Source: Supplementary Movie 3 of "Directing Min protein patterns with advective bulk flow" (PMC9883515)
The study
The authors combine simulations with cell-free experiments on purified E. coli MinD and MinE, which form patterns on a supported lipid bilayer, and test how flow of the solution above the membrane affects these patterns at different MinE:MinD (E:D) ratios.

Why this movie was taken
It is the wild-type MinE experiment at an initial E:D ratio of 10 (1 µM MinD, 10 µM MinE, with ATP), in a lipid-coated flow channel about 200 µm high. MinD-Cy3 is magenta and MinE-Cy5 green. After an opening text card, one region is shown under four conditions listed on the card: without flow, 0.11 mm/s, 0.23 mm/s, and 0.23 mm/s reversed (average flow speeds across the channel). Spinning disk microscope, 20x objective; the image is stitched from adjacent fields of view, so seams show. One frame per 15 s; clock at top left, apparently restarting for each condition. Imaging at each flow rate followed at least 15 min of waiting. Scale bar 100 µm. The paper's figure has flow left to right; the direction is not stated for this movie.

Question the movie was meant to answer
Does bulk flow, its speed or its direction affect the shape, orientation or movement of the Min patterns at this E:D ratio?

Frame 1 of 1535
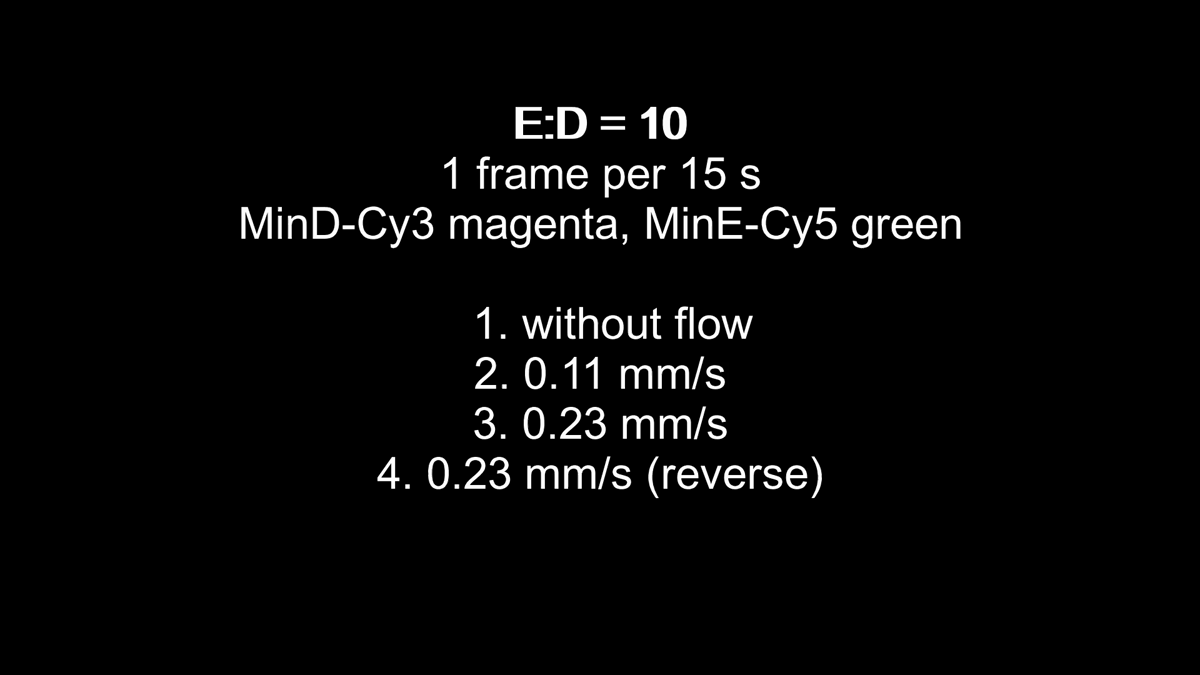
The system is the E. coli Min oscillator rebuilt from two proteins, a flat lipid bilayer and ATP. From other work, ATP-bound MinD dimerises, inserts its amphipathic helices into the membrane and cooperatively recruits more MinD as well as MinE. MinE triggers MinD's ATPase, so MinD falls off and must swap ADP for ATP in solution before it can rebind. This cycle of attachment, recruitment and release organises the proteins into patterns; in the cell, it keeps the division site away from the poles. Wild-type MinE also switches between a latent form in solution and a reactive form that binds MinD.

Here MinE outnumbers MinD tenfold, so released MinD probably meets MinE soon after it rebinds. Flow should mainly carry the dissolved proteins, displacing them before they reattach, while membrane-bound protein moves far less. Because fluid slows towards the membrane, molecules there feel less than the average speed. The experiment therefore asks whether transport through solution can steer the pattern, and reversal tests whether any bias truly follows flow.

The frame is only the text card listing the four conditions, with no MinD or MinE signal, so the pattern's starting state is still unknown.

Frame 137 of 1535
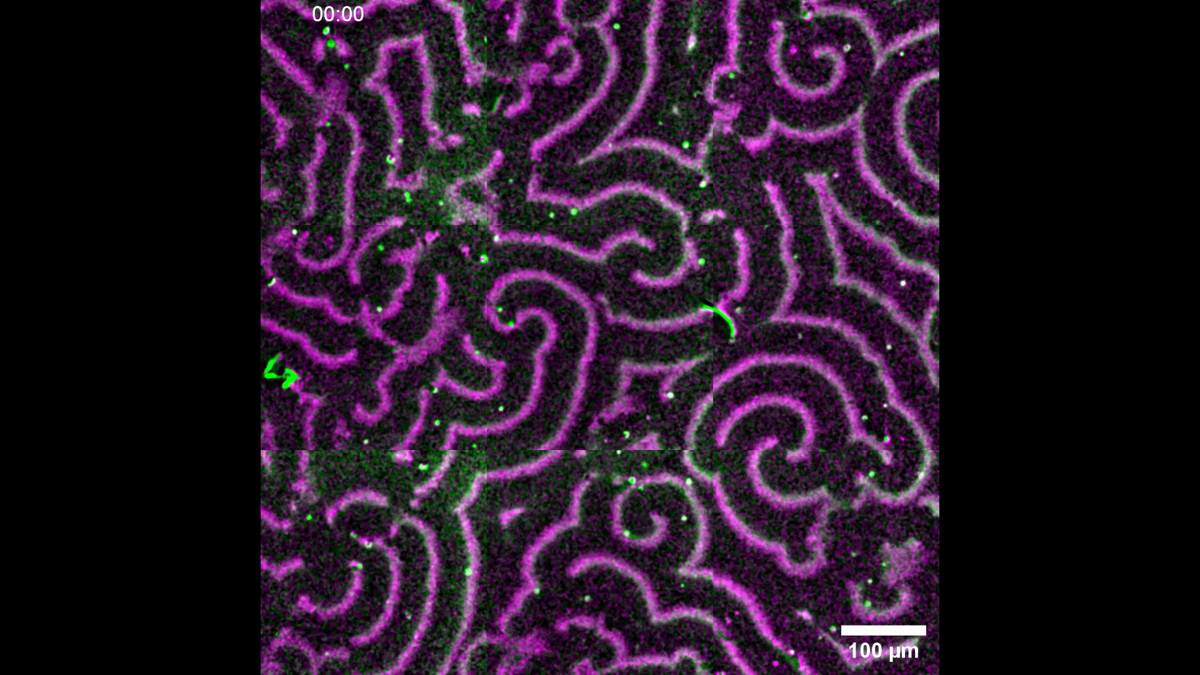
Without flow, MinD and MinE have already organised into narrow membrane bands, many curled into spirals. These suggest travelling waves: MinD recruits more MinD at a front, MinE accumulates and strips it off behind, and the membrane stays depleted until enough MinD has recharged with ATP and rebound. A single time point cannot show which way the bands move. The bands are only about 10 µm wide, with gaps of roughly 40 µm between neighbouring spiral arms, so MinD covers a small part of the membrane, as expected if abundant MinE ends each binding episode quickly. MinE signal overlaps MinD within the bands, but a lag behind MinD is not clear at this resolution.

Spirals curl both ways, and bands run in all directions, with free ends and sharp cusps, where fronts from different centres have probably met. The bilayer thus imposes no obvious common direction, giving a disordered baseline for judging flow. Compact, intense MinE spots and fibres are probably aggregates.

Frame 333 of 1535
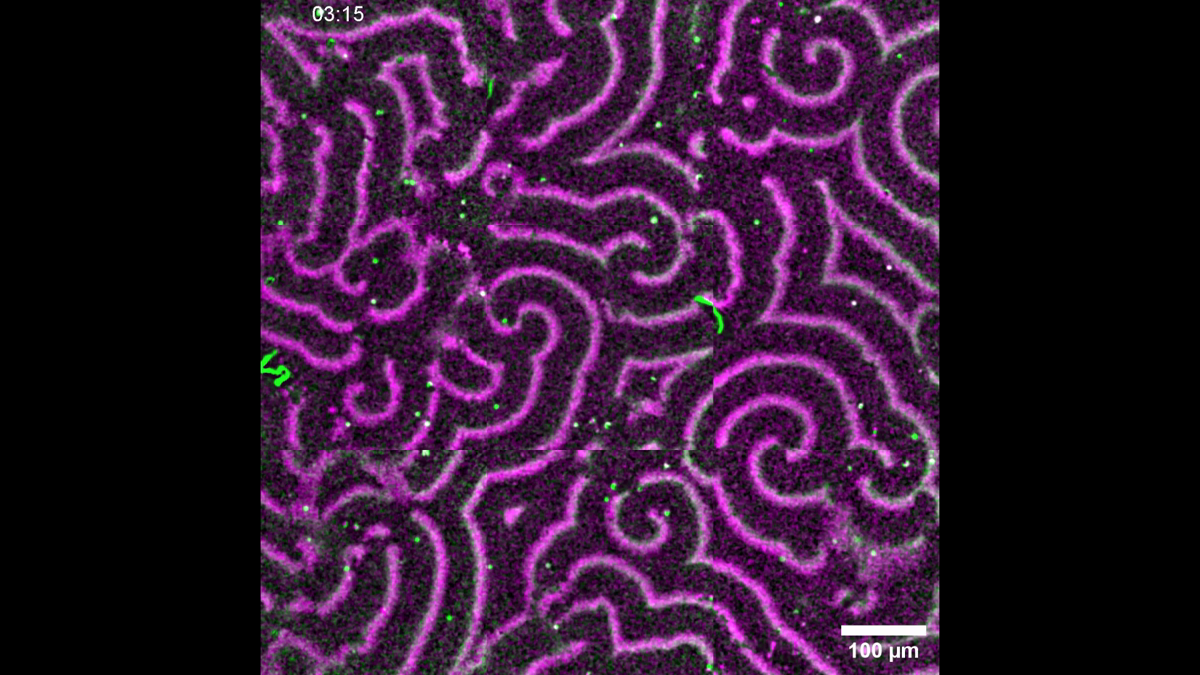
The spirals are turning and sending waves outward, with a new wave passing any spot about every 47 s, so their near-identical shapes at 00:00 and 03:15 mark roughly four wave passages rather than a static pattern. The large spirals have two arms, so each needs about two passages for a full turn. With about 50 µm between successive arms, the fronts move at roughly 1 µm/s. The protein itself need not travel that far: MinD probably binds just ahead of each front and MinE releases it behind, since MinE at a given spot rises about 2–3 s after MinD.

Between neighbouring centres, bands repeatedly close into triangles, shrink and vanish. Colliding waves probably annihilate because the membrane behind each is temporarily unable to support another.

The large spiral cores stay in place. Toward the left edge, bands break and rejoin into hooks and rings, but they do so again in each cycle, so this is largely part of the rhythm. Diffuse MinD patches return there and at a few other weak spots, perhaps where binding starts broadly before sharpening into a front. Without flow, waves run in all directions, with only a modest excess heading toward one end of the channel.

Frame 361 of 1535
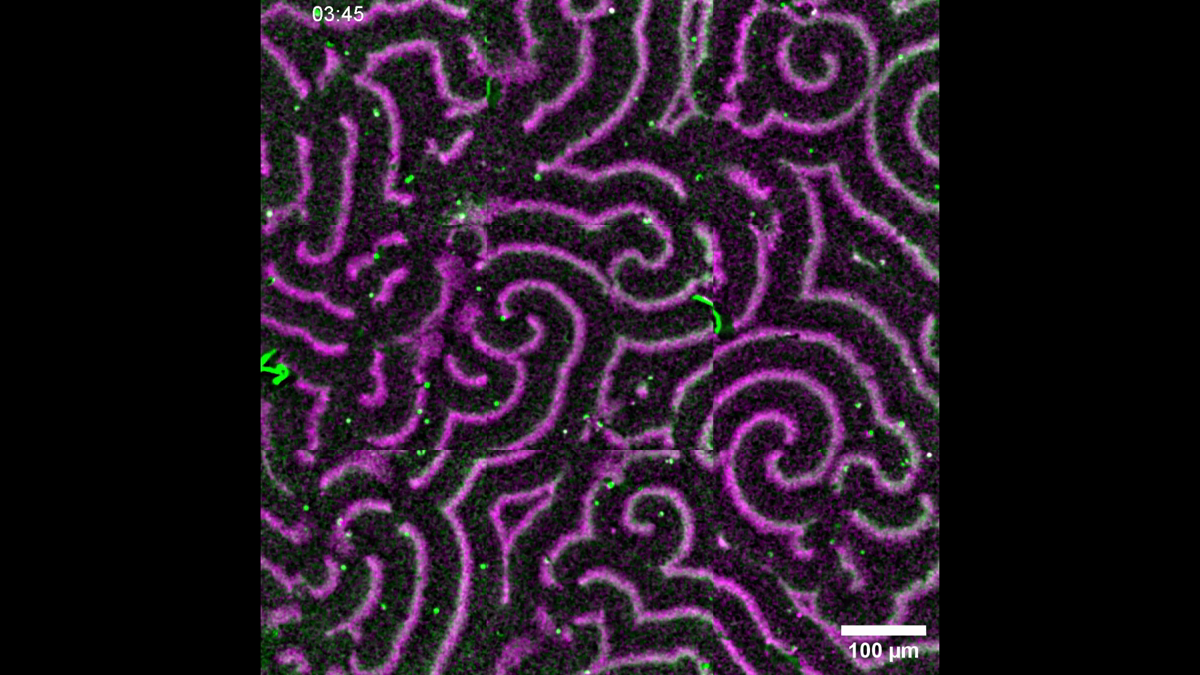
MinD and MinE keep cycling without flow, and the waves still run in many directions. The central spiral's fronts advance about 30 µm in 30 s, matching the earlier speed. The large two-armed spirals turn only about a third of a turn here, as expected if a full turn takes two wave periods.

Opposing fronts beside the lower spiral close an open pocket into a small triangle with a line trailing from it, while the remnant from the previous collision disappears. Each new pair of waves thus meets in nearly the same place, set by the timing of neighbouring centres.

Near the lower right edge, diffuse MinD gives way to a defined band within 15 s, supporting the idea that broad binding can sharpen into a front, probably once MinE begins stripping its rear. Hooks at the left meanwhile break into short pieces.

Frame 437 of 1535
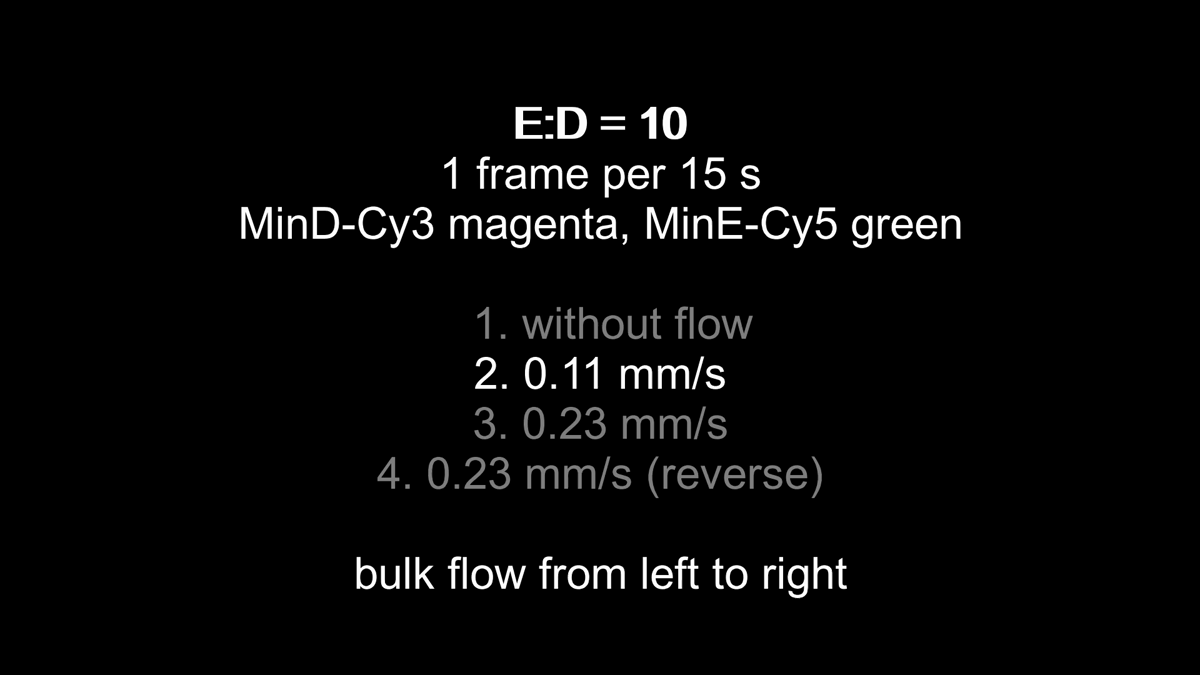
Without flow, MinD and MinE cycle to the end as a repeating wave pattern with no dominant heading. The membrane at 04:30 nearly reproduces 03:45, and 04:45 nearly reproduces 04:00, so successive waves arrive about every 45–48 s. The two-armed spirals look alike after half a turn, and the collision triangle beside the lower spiral reopens, shrinks and reforms in the same place. The left-hand hooks also return after breaking up.

The card now introduces 0.11 mm/s and states that flow runs left to right. That average is about 100 times the wave speed, but a parabolic flow profile would give only about 3 µm/s at 1 µm above the membrane. Released MinD and MinE should therefore be displaced more the farther they diffuse before rebinding. With at least 15 min before imaging, the next frames should show the adapted pattern rather than its onset. No response is visible yet.

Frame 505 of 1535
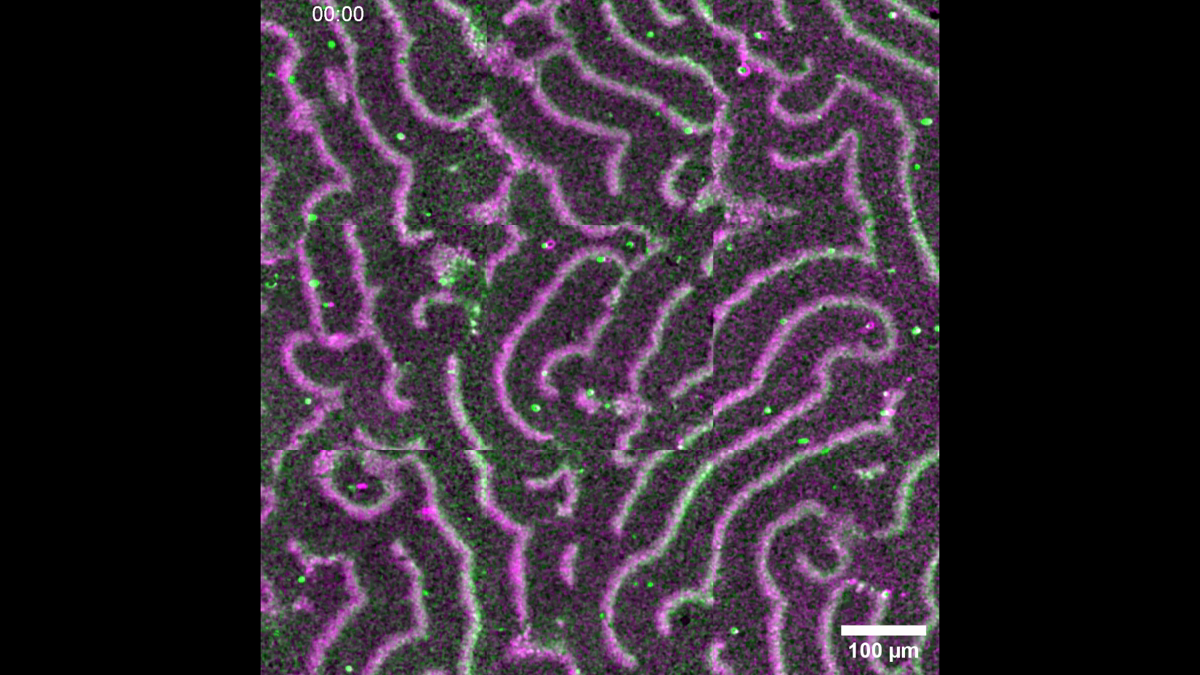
With solution flowing at 0.11 mm/s, MinD and MinE still form membrane waves, but the pattern has been reorganised. The large paired-arm spirals are gone, replaced mostly by longer, gently bent bands. Many run across the flow, especially in the upstream half, while others lie obliquely, so the alignment is only partial. Small hooks, rings and curled ends persist. Neighbouring long bands are often about 60 µm apart, slightly wider than before.

Flow probably acts on the dissolved pool: MinD and MinE released from a band drift downstream before rebinding, which makes the two sides of a band unequal and weakens symmetric spiral centres. Slow remodelling during the wait could contribute, so later conditions matter.

Several upstream bands look MinE-rich on their downstream edge. If MinE trails MinD, those fronts would be heading upstream, but a channel offset could mimic this, and a single time point cannot show direction.

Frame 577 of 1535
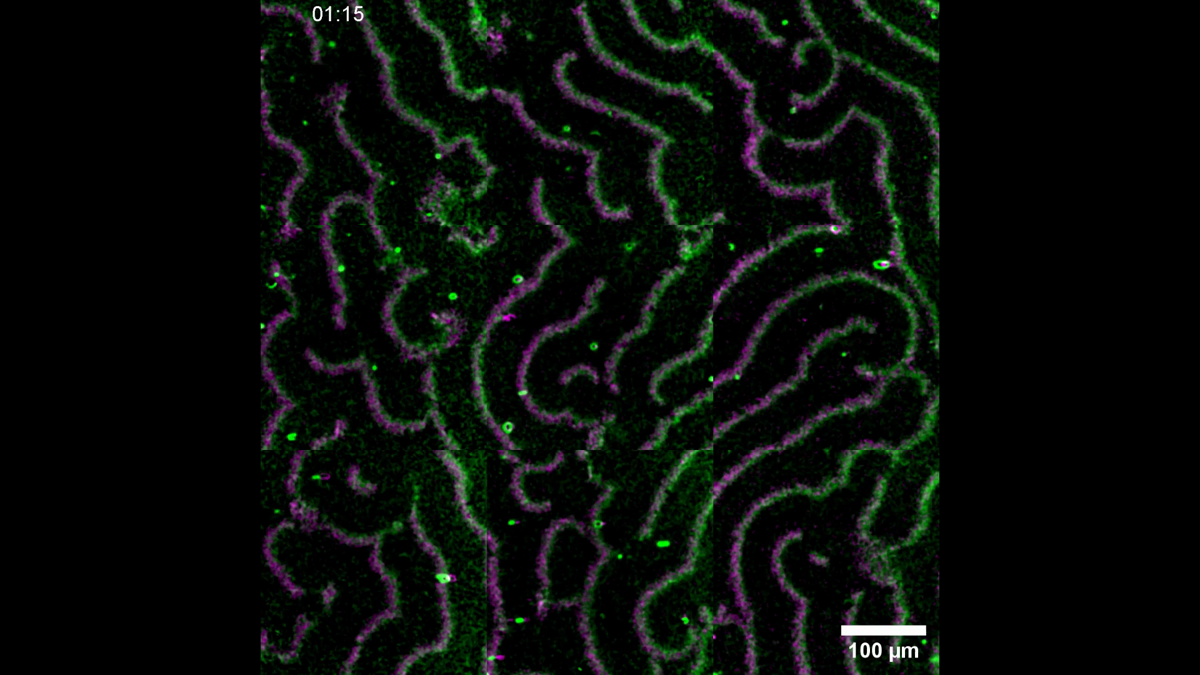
With solution flowing at 0.11 mm/s, MinD and MinE waves now mostly travel upstream. Long bands across the upstream and central membrane advance against the flow at about 1.2 µm/s, and the pattern at 00:45 nearly reproduces 00:00, so the rhythm stays close to the 45–48 s seen without flow. Flow has changed the direction more than the cycle time.

Protein carried along by the liquid would move the other way, so the fronts must advance by new binding. Probably recharged MinD arriving from upstream favours attachment on that side, while MinE strips the downstream rear. That fits the MinE-rich downstream edges noted earlier, though brightness varies too much between frames to compare protein amounts.

The bias is incomplete. Near the downstream edge, a hairpin breaks; its outer limb expands downstream into a neighbouring band while the inner free end curls into the next hairpin. Wave sources therefore persist, but their downstream-going fronts stay short.

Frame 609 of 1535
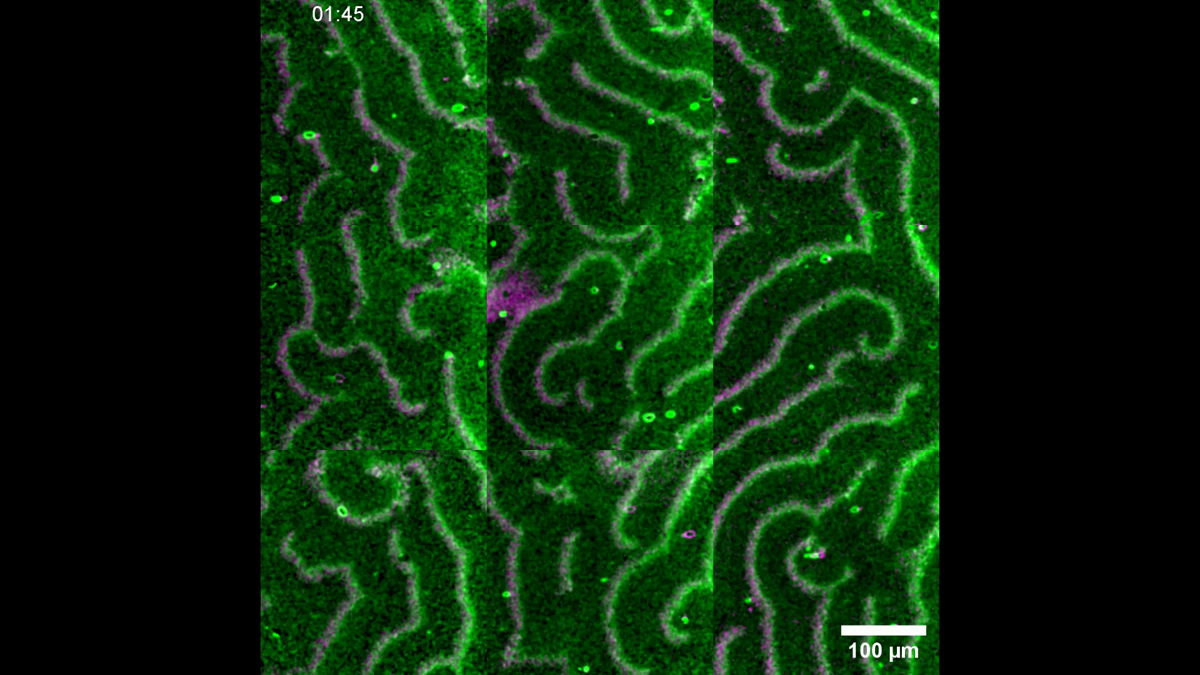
MinD and MinE waves keep marching upstream at an unchanged pace: well-separated bands advance about 35–40 µm in 30 s. The source near the downstream edge also runs through another cycle, so the hairpin described before is a recurring generator. The hairpin's outer limb spreads downstream and breaks up near its neighbour, while the inner band's free end hooks over and becomes the next hairpin. Its upstream limb joins the train of fronts. Flow at this speed therefore biases propagation without eliminating local re-entry into recovered membrane.

A diffuse, MinD-rich and MinE-poor patch appears on the upstream side of a central band. It ends sharply at an image seam, so it was present in only one of the adjoining exposures and is probably an aggregate drifting past out of focus rather than MinD binding to the membrane. The rising MinE background follows the individual image tiles, so it probably reflects focus or illumination rather than mass release into solution.

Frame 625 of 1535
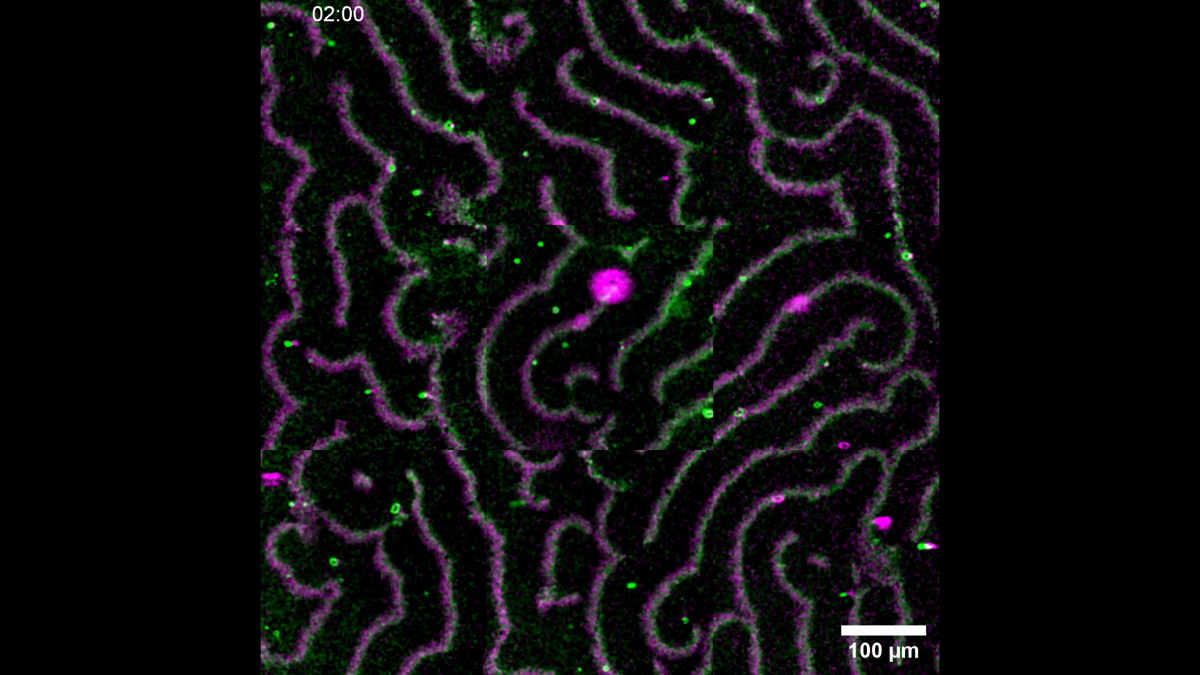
MinD and MinE waves advance about another 20 µm upstream, while local fronts keep colliding and re-entering. In the centre, the arch joining two bands has expanded into the wave beside it; the facing stretches vanish, and the upstream limb becomes continuous with that neighbour. A short MinE-rich, MinD-poor remnant near the meeting point fits annihilation in which MinE leaves last, though a MinE fibre could look the same. Elsewhere, a small MinD spot grows into a hook about 50 µm long, probably where MinD reattached to recovered membrane.

The diffuse patch upstream of the central band is gone and the band is unchanged, as expected for passing material. The new bright MinD disc and nearby blobs are probably likewise aggregates carried by the flow, some out of focus. The sudden drop in MinE background supports its optical origin.

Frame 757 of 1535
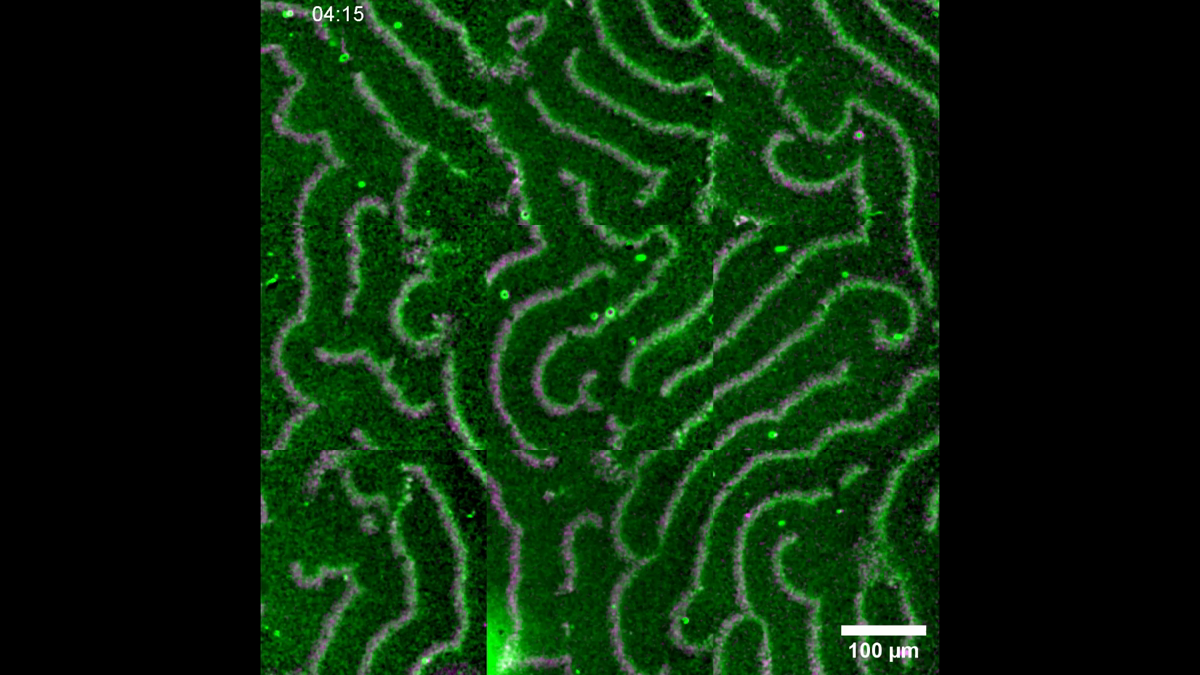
MinD and MinE now repeat essentially the same upstream-moving wave pattern for about three cycles, so at 0.11 mm/s this looks like an adapted rhythm rather than continuing reorganisation. The long fronts recur with nearly the same shapes, but at 04:15 many lie some 15–20 µm downstream of their 02:00 positions. Because they move upstream at about 1.2 µm/s, they are probably just short of completing a third cycle, making the period about 50 s, slightly longer than my earlier 45–48 s estimate.

The wave sources hold their places despite the flow. The small hook inside the central curved band grows and is renewed each cycle, probably because its free end keeps re-entering membrane where MinD can bind again.

Above it, neighbouring fronts repeatedly close into a small triangle, then leave a MinE-rich speck. This recurrence favours annihilation over the MinE fibre I considered. The MinD disc was gone within 15 s without disrupting the bands, as expected for a passing aggregate.

